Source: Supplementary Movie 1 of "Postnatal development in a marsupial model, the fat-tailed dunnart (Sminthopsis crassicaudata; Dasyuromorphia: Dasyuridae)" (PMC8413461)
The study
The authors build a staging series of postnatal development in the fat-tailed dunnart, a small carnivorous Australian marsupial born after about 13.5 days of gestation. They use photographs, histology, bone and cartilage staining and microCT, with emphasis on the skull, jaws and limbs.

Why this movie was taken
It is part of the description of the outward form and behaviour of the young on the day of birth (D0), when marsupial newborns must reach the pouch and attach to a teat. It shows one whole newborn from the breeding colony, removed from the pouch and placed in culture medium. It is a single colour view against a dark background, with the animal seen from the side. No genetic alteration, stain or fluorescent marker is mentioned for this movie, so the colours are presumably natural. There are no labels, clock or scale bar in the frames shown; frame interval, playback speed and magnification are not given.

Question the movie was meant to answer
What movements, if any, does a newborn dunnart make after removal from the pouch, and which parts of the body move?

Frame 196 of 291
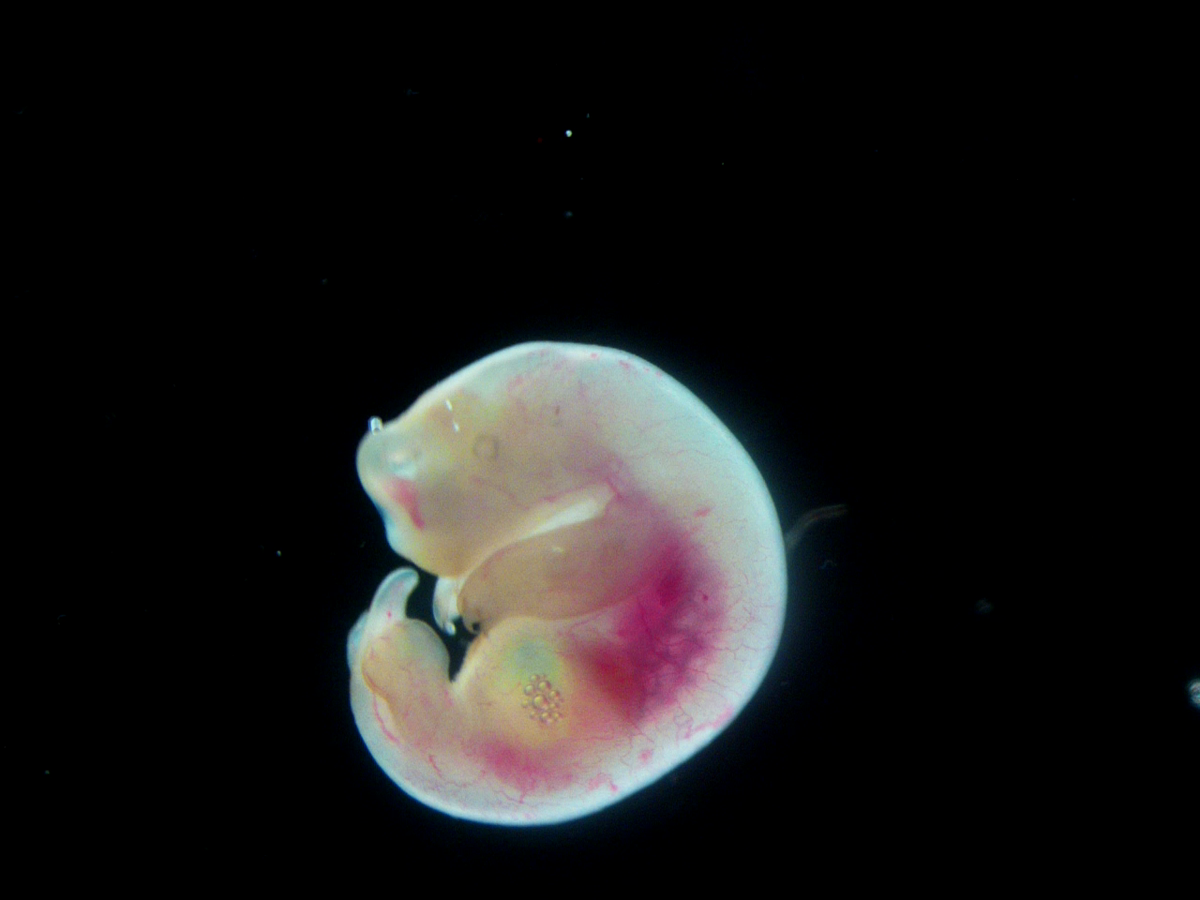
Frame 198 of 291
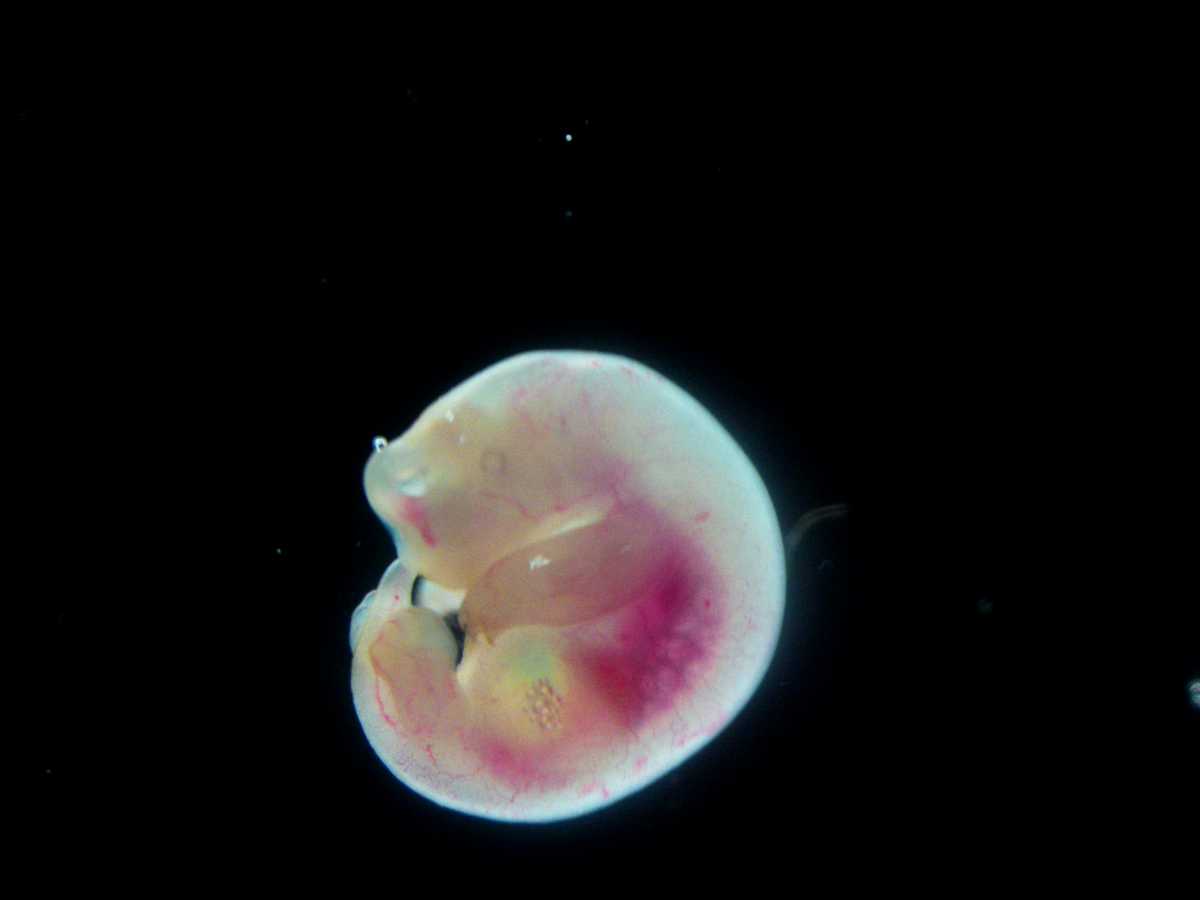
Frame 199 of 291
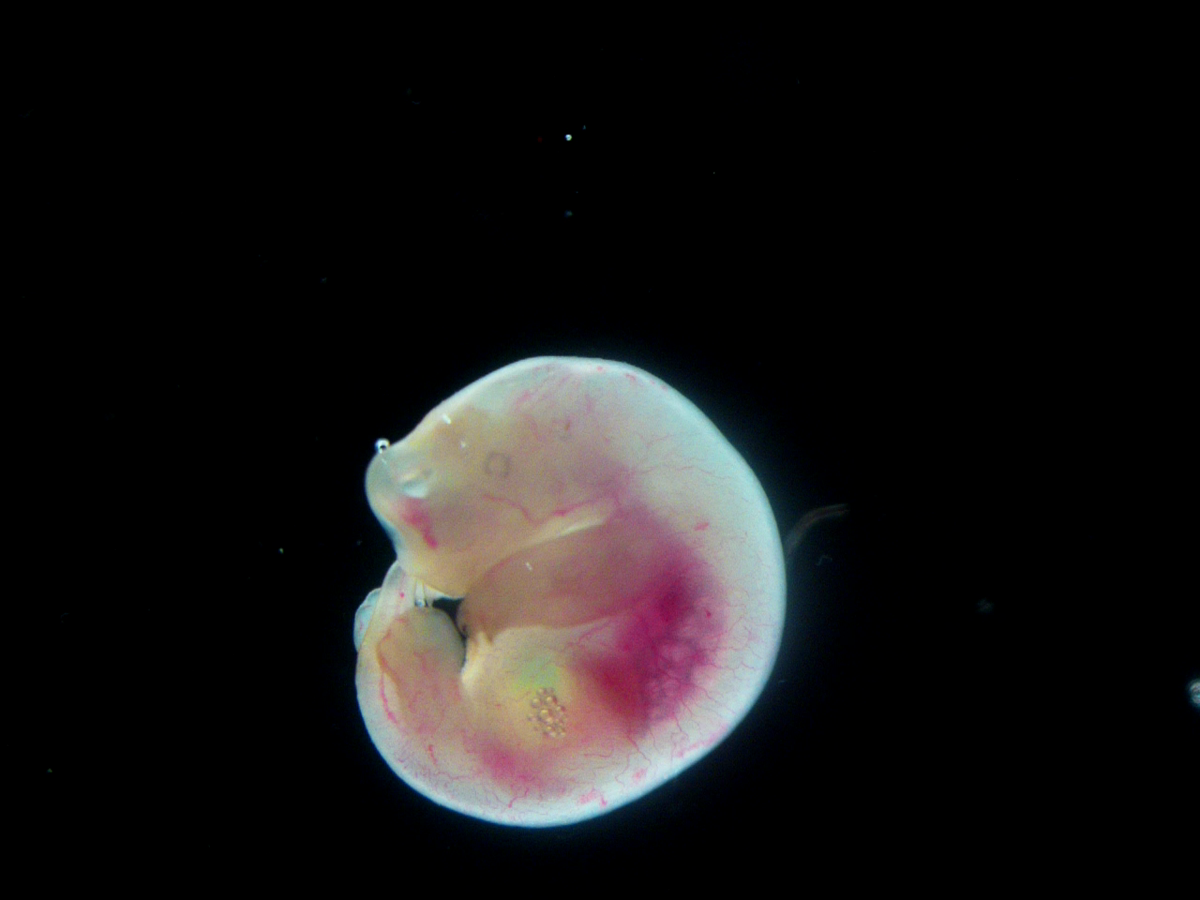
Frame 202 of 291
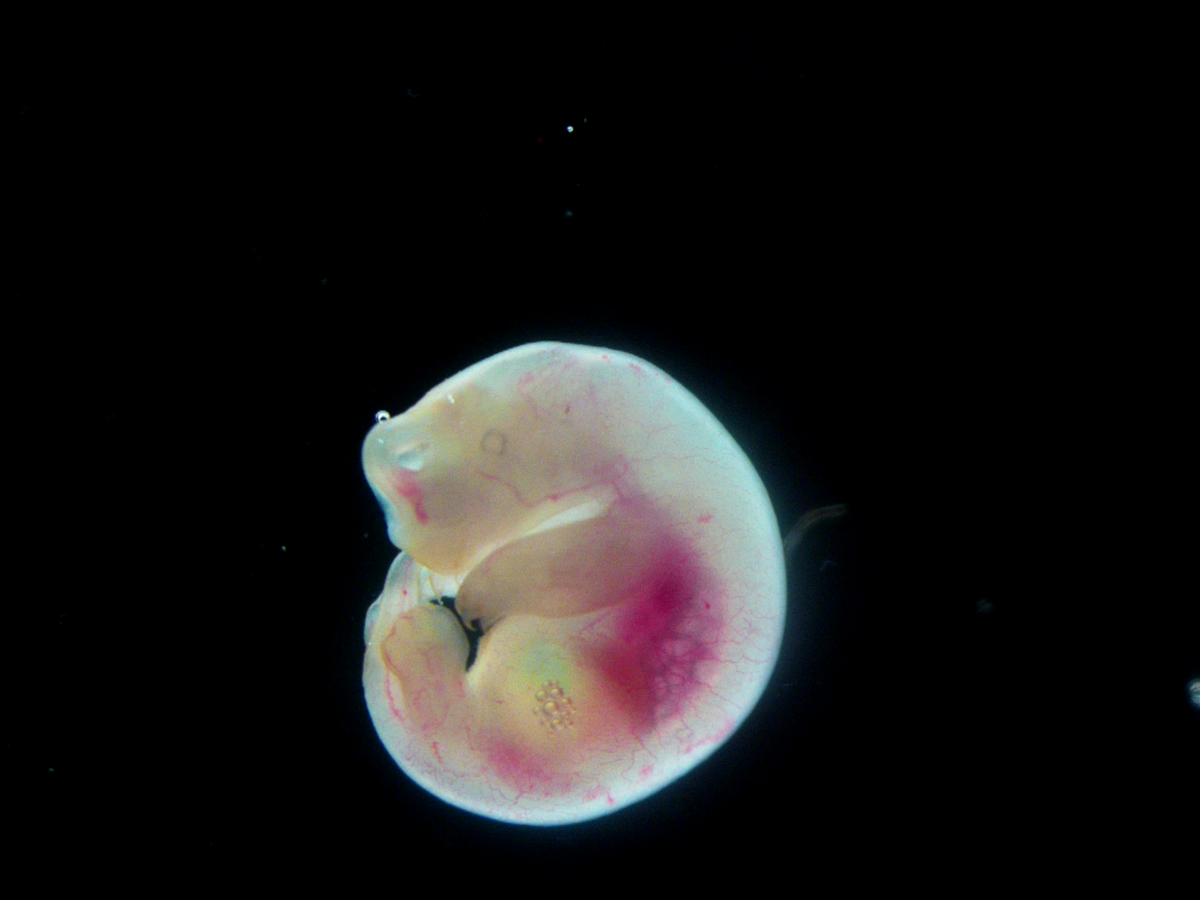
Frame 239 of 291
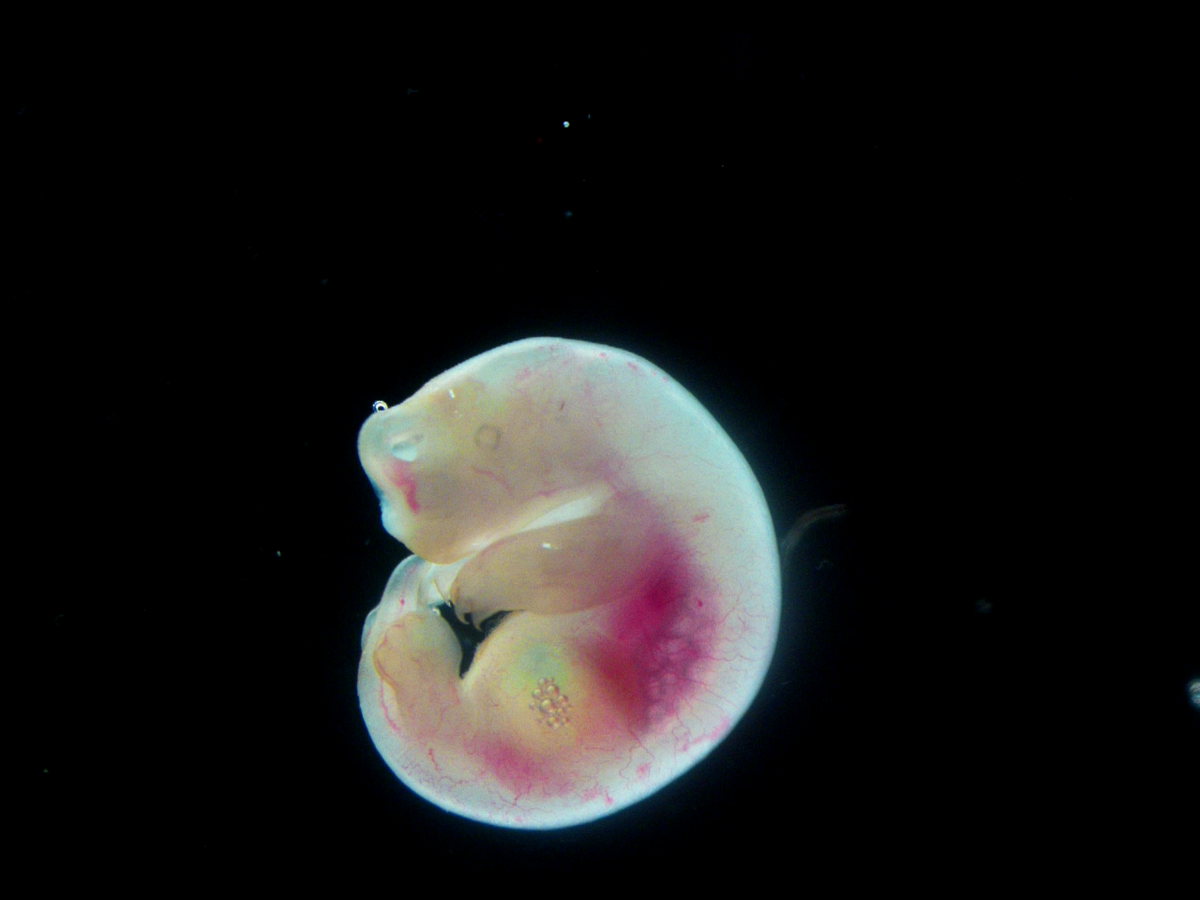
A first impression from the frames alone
Possible flush of surface veins at the peak of each strong curl. Seen: at 198-199 and again at 277-278 the vessel running from the cheek along the neck becomes darker and traceable over a longer length. The near forelimb and side of the head also look more blood-tinted than at 191 or 257-266. Both partly fade as the body unwinds (202-208, 281-291). Earlier notes explained the sharper flank vessels as reduced blur, but that does not obviously explain a tint change across the forelimb and head. Known: contracting the trunk wall raises internal pressure and can hold back or displace venous blood. Inference: the curl may squeeze blood from trunk into head, limb and skin vessels. In an animal that exchanges gas mainly through its skin, this could briefly alter skin perfusion. Tilt, neck folding, focus or camera colour adjustment remain serious alternatives.

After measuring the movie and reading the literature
Newborn dunnart looks redder when it curls hard
In both strong curls filmed in one day-old dunnart, the head and forelimb turned redder and a cheek vessel showed about twice as strongly, perhaps because the squeeze pushes or holds blood there, although bending of the translucent tissue could also explain it.

A newborn dunnart is translucent enough for its blood to be watched directly, and the first reader suspected that it flushes when it curls. The decisive control, bending it passively or measuring flow, cannot be made from this file. The nearest test available did not favour blood flow: at matched body outline, the tint was the same while curling and uncurling.

The colour change itself is real in 2 of 2 strong curls, peaking at frames 199 and 278. The whole animal's red-to-green ratio more than doubles while mean red hardly changes; green falls most, as expected with more haemoglobin in the light path. Background and edge object do not follow and the back barely changes, which argues against the camera.

I aligned the turning head on eye ring, naris and mouth streak. Cheek redness rose from 0.05 to 0.20 and from 0.115 to 0.23, against frame noise of 0.013; temporal, parietal and forelimb regions also rose. The cheek vessel's integrated contrast, which tolerates blur, was 0.46 +/- 0.07 at rest and reached 0.84 and 1.00. It passed 0.70 in no resting frame, but in only 2 of 5 frames of the first curl and 13 of 15 of the second. It had not faded by 281, as first reported, but fell at 290. Its width did not measurably change. Seven weak curls gave no vessel rise and only cheek changes within noise.

The best explanation is that a hard trunk contraction displaces blood towards, or dams it within, the head and forelimb, about 55% likely. Local vessel contrast doubling on a head whose landmark spacing stayed near rest supports it. Bending optics is a strong rival at about 40%: redness follows outline area closely (r -0.98 and -0.96), without lag, and a matching loss from heart or trunk was not shown. Direction of flow, venous identity, pressure and gas exchange are untested.

All other movies are microCT renderings, so replication is two curls in one animal. The source paper uses this movie for a weak climbing motion and reports no movement-linked flush in the text passages, Figs 1-3 or Supplementary Fig. 1. Jugular filling during straining is established, with the same kind of optical readout, in adult humans, and trunk-to-limb blood shifts likewise; skin breathing in newborn dunnarts is known. I found no paper describing this in a newborn marsupial. It is at most a modest new case of ordinary straining physiology.

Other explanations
1) Bending optics: flexion thickens or compresses translucent tissue, brings deeper blood into the light path, or presses the vessel towards the surface (about 40% as main cause, and probably contributes in any case). For: no tint hysteresis and zero-lag coupling; vessel width unchanged; forelimb and neck fold move strongly. A check fits suggested about 10% foreshortening, but those fits misaligned at the peaks. Against: three patches on the fairly rigid head redden, and local vessel contrast rises while bare tissue bands do not.
2) Focus: some vessels sharpen, but integrated contrast tolerates blur and blur cannot redden broad patches (about 3%).
3) Camera white balance or exposure: background and mean red do not follow, and the back hardly changes (about 1%).
4) Active vasodilation: rise and fall within a few frames, tied to movement (about 1%; frame time is unknown).

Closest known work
Nearest: PMC9668675 (opened). In nine adult humans, Valsalva strain raised central venous pressure, enlarged the jugular vein (0.4 to 1.1 cm2) and raised its optical attenuation. Same principle and optical readout; differs in species, age, and in having measured pressure and vein size. Left as new: only the sight of a movement-linked reddening in one newborn marsupial.
PMC4703783 (opened): abdominal expiration shifts blood from trunk to extremities in adult humans; same proposed mechanism, not optical.
PMC3548826 (opened): newborn fat-tailed dunnarts rely almost entirely on skin gas exchange and rarely inspire; no movement-linked perfusion in passages read.
PMC12159325 (opened): dense skin capillaries in newborn opossum; anatomy.
PMC11809135 (opened): dunnart embryology; nothing on flushing in passages read.
PMC6553572 (abstract only): newborn opossum motor behaviour, no circulation.

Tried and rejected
Patch tracking drifted. Optical-flow warps and flow-fitted head alignment misplaced the eye at the peaks; head values use landmarks, forelimb values hand-placed boxes. Heart pallor as a compensating loss: similar lows occur between curls. Heart-rhythm change after the curl: intervals, about 13 frames early on, were already irregular before it, and frame timing is unknown. Delayed fading or hysteresis as proof of blood flow: tested, not found. Vessel widening: not detected. Dose response in weak curls: 0 of 7 for the vessel.

